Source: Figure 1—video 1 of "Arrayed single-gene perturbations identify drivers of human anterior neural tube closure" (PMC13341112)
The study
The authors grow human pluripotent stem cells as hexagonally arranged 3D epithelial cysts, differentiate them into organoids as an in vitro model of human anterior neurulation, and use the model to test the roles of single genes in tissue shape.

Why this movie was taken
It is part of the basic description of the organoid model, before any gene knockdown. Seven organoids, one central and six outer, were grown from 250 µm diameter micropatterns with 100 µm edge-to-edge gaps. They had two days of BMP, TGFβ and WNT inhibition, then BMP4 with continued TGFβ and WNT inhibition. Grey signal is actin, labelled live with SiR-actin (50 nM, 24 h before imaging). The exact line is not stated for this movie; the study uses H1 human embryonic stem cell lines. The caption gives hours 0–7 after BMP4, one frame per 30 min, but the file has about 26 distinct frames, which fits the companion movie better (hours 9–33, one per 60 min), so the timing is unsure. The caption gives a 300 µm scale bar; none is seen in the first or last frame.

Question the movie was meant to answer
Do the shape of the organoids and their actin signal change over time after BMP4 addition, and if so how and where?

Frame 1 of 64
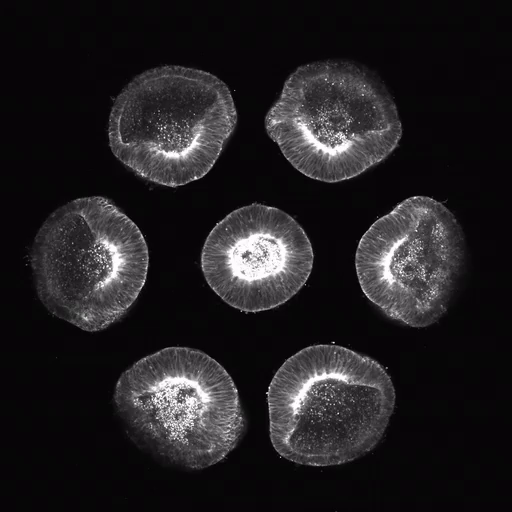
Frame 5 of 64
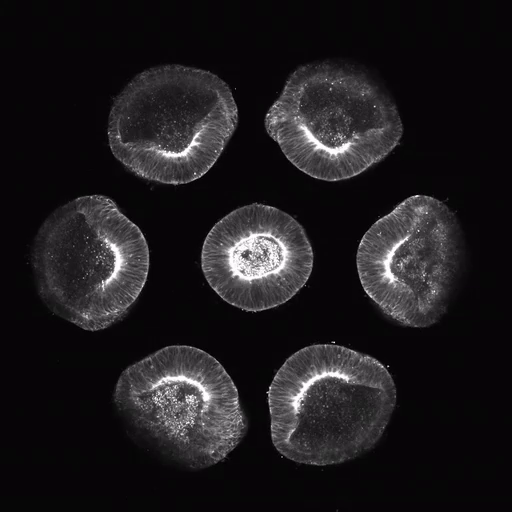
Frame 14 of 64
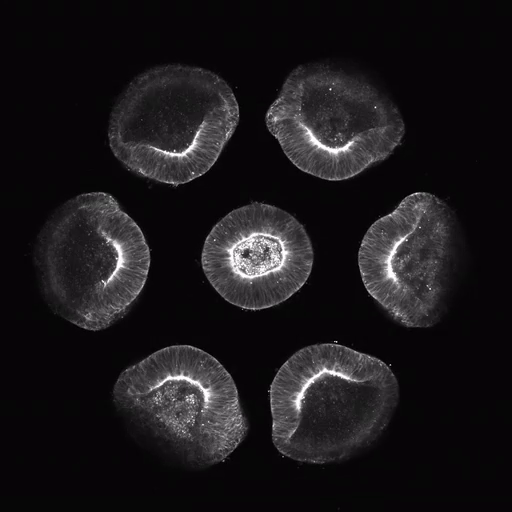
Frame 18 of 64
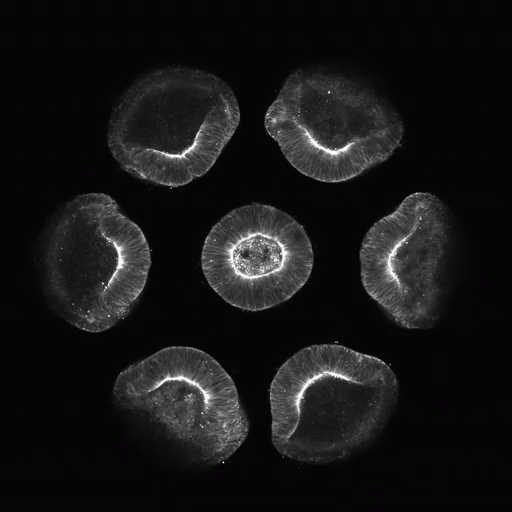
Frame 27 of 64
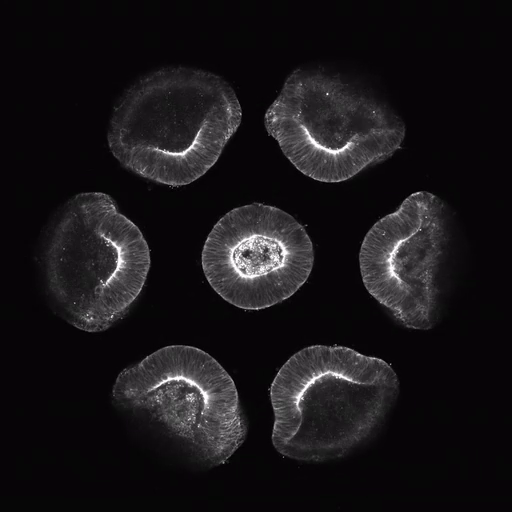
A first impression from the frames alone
Shape change is under way before a BMP4 fate switch is likely to act. Seen: at frame 1 every outer organoid already has a tall, actin-rich wall facing the central organoid, and the ragged-lumen one already has a protruding marginal lobe. By frames 14-18, about 1.5-2 h on the caption schedule, outward walls recede and belts straighten. Established: a BMP-driven fate change works through transcription, so a full change of epithelial type normally takes many hours. Inference: early folding may continue a mechanical programme set up by geometry during the inhibitor days, with BMP4 amplifying or stabilising it. The movie has no untreated arm, so a fast BMP effect or focus drift stays possible.

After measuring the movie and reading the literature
Early folding probably reflects an ambiguous movie clock
All six outer organoids already have a tall inward wall when this movie starts, but the paper's stained samples look less advanced a full day after BMP4, so the movie's "hour 0" is probably not the first BMP4 dose and gives no good evidence that folding precedes BMP4.

The first reader saw outer organoids that are lopsided from the opening frame and changing within two nominal hours, and suggested folding may begin before BMP4 can act. The decisive tests, a Day 0 image, an untreated arm or acquisition metadata, do not exist in the material, so what follows is a judgement about the clock, not a proof.

Seen: the file holds 15 real images, exactly the caption's 0-7 h at 30 min. At frame 1, 6 of 6 outer organoids have a tall inward wall, about 34.5 px or 75 um, and one has a clear marginal bump. Mean radial extent falls from 124 to 115 px by frame 18 and to 100 by frame 61. Area falls in 6 of 6 at a threshold corrected for dimming. But the belts do not straighten (bend 10.1 px, then 10.4), and the inner wall does not thicken. Some recession may be tissue leaving the single focal plane.

The interpretation requires hour 0 to be the first BMP4 dose. The fixed series argues against this, on small numbers: one confocal organoid and apparently one array at Day 1. After 24 h of BMP4 the confocal organoid is a ring with a thinner inward wall and weak N-cadherin; the tall U-shaped plate is a Day 2 picture. Video 2 at 'hour 9' shows lobes on 6 of 6 outer organoids, at or beyond Day 2. Since BMP4 medium is added on Day 0 and again on Day 2, the hours may count from the second addition. That offset is inferred.

Several facts count against a tidy answer. Day 1 organoids are already mildly asymmetric, with inward-biased N-cadherin and faint inward ZO1 arcs. Frame 1 outlines are still nearly round (solidity about 0.98), so frame 1 looks intermediate between Days 1 and 2. A Day 1 start fits this movie but makes video 2 too early. A faster live batch remains possible.

Two further points weaken the pre-BMP4 idea. In the one array given 10 ng/ml BMP4 only on Days 2-4, 6 of 6 outer organoids are round at Day 4; this endpoint cannot exclude an early transient. And BMP4 can induce GATA3 protein within 2 h in human embryonic stem cells, so 'too early for BMP4' is unsafe.

A start-of-imaging transient may contribute to the first two hours, but the evidence is weak: a later interval is almost as large. Cause and mechanism of the shape change are untested. The useful residue is a caution: do not date folding relative to BMP4 from these videos until the clock is clarified.

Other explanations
1. Faster live batch (SiR-actin stabilises actin; other plate), caption clock correct but BMP4-driven or otherwise unexplained: about 10%; untested.
2. Mechanical or geometric programme before BMP4 (first reader): about 6%. For: asymmetry at nominal 0 h, and some asymmetry already at Day 1. Against: Day 1 confocal organoid less advanced; with 10 ng/ml BMP4 only on Days 2-4, 6 of 6 outer organoids in the one array shown are round and lobeless at Day 4. That array is an endpoint and did receive late BMP4, so it tests folding, not an early transient lopsidedness.
3. Direct BMP4 effect within 2 h: about 4%. For: GATA3 protein at 2 h in BMP4-treated hESC. Against: the wall is tall at frame 1, before any interval has passed.
4. Focus, warming or bleaching at the start of imaging, as a contributor to the frame 1-18 change whatever the clock: about 35%. For: outer wall dims 0.62 to 0.43 relative to the centre by frame 18 then plateaus (0.43-0.50); the first interval is the largest in both movies. Against: in this movie the first interval (0.0455) hardly exceeds a later one (0.0423); video 2's first jump (0.166) coincides with a background fall of 17.0 to 10.4 and a shift of the array, absent here, so it is a weak control; central rim texture barely changes early (0.261 to 0.240); narrowing continues to frame 61.

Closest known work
Nearest: PMC13341112 (source, opened): same organoids; tall inward U-shaped plate dated to Day 2. PMC12330715 (its preprint, passages opened): same staging and Day 0 and Day 2 BMP4 media; the passages I searched mention no SiR-actin timelapse. PMC7487786 (passages opened): GATA3 protein 2 h after BMP4 in hESC; differs in having no 3D folding. PMC12440350 (Insight, passages opened): gene knockdowns, no onset timing. PMC5769627 (abstract only): radial pSMAD1 in BMP4-treated micropatterned colonies. Karzbrun et al. 2021, cited for the protocol, was not read (my guessed identifier failed), so prior description of onset there is unchecked. Left as new: only the mismatch between video hours and fixed-stage days.

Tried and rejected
First wall and belt measurement failed because profiles began inside the central organoid; values discarded, replaced by a check. Bleaching as the sole cause of shrinkage: rejected (area falls at a scaled threshold, 6 of 6). Lateral drift: rejected (centre stays within about 3 px). Belt straightening: rejected. My first wording that Day 1 is symmetric: withdrawn after enlarging the panels. Video 2 as a clean control for a start-of-imaging transient: withdrawn, because its background and position also jump. One continuous clock across both videos: not established (positions and shapes differ). Duplicate frames: each time point is held 4-5 frames.

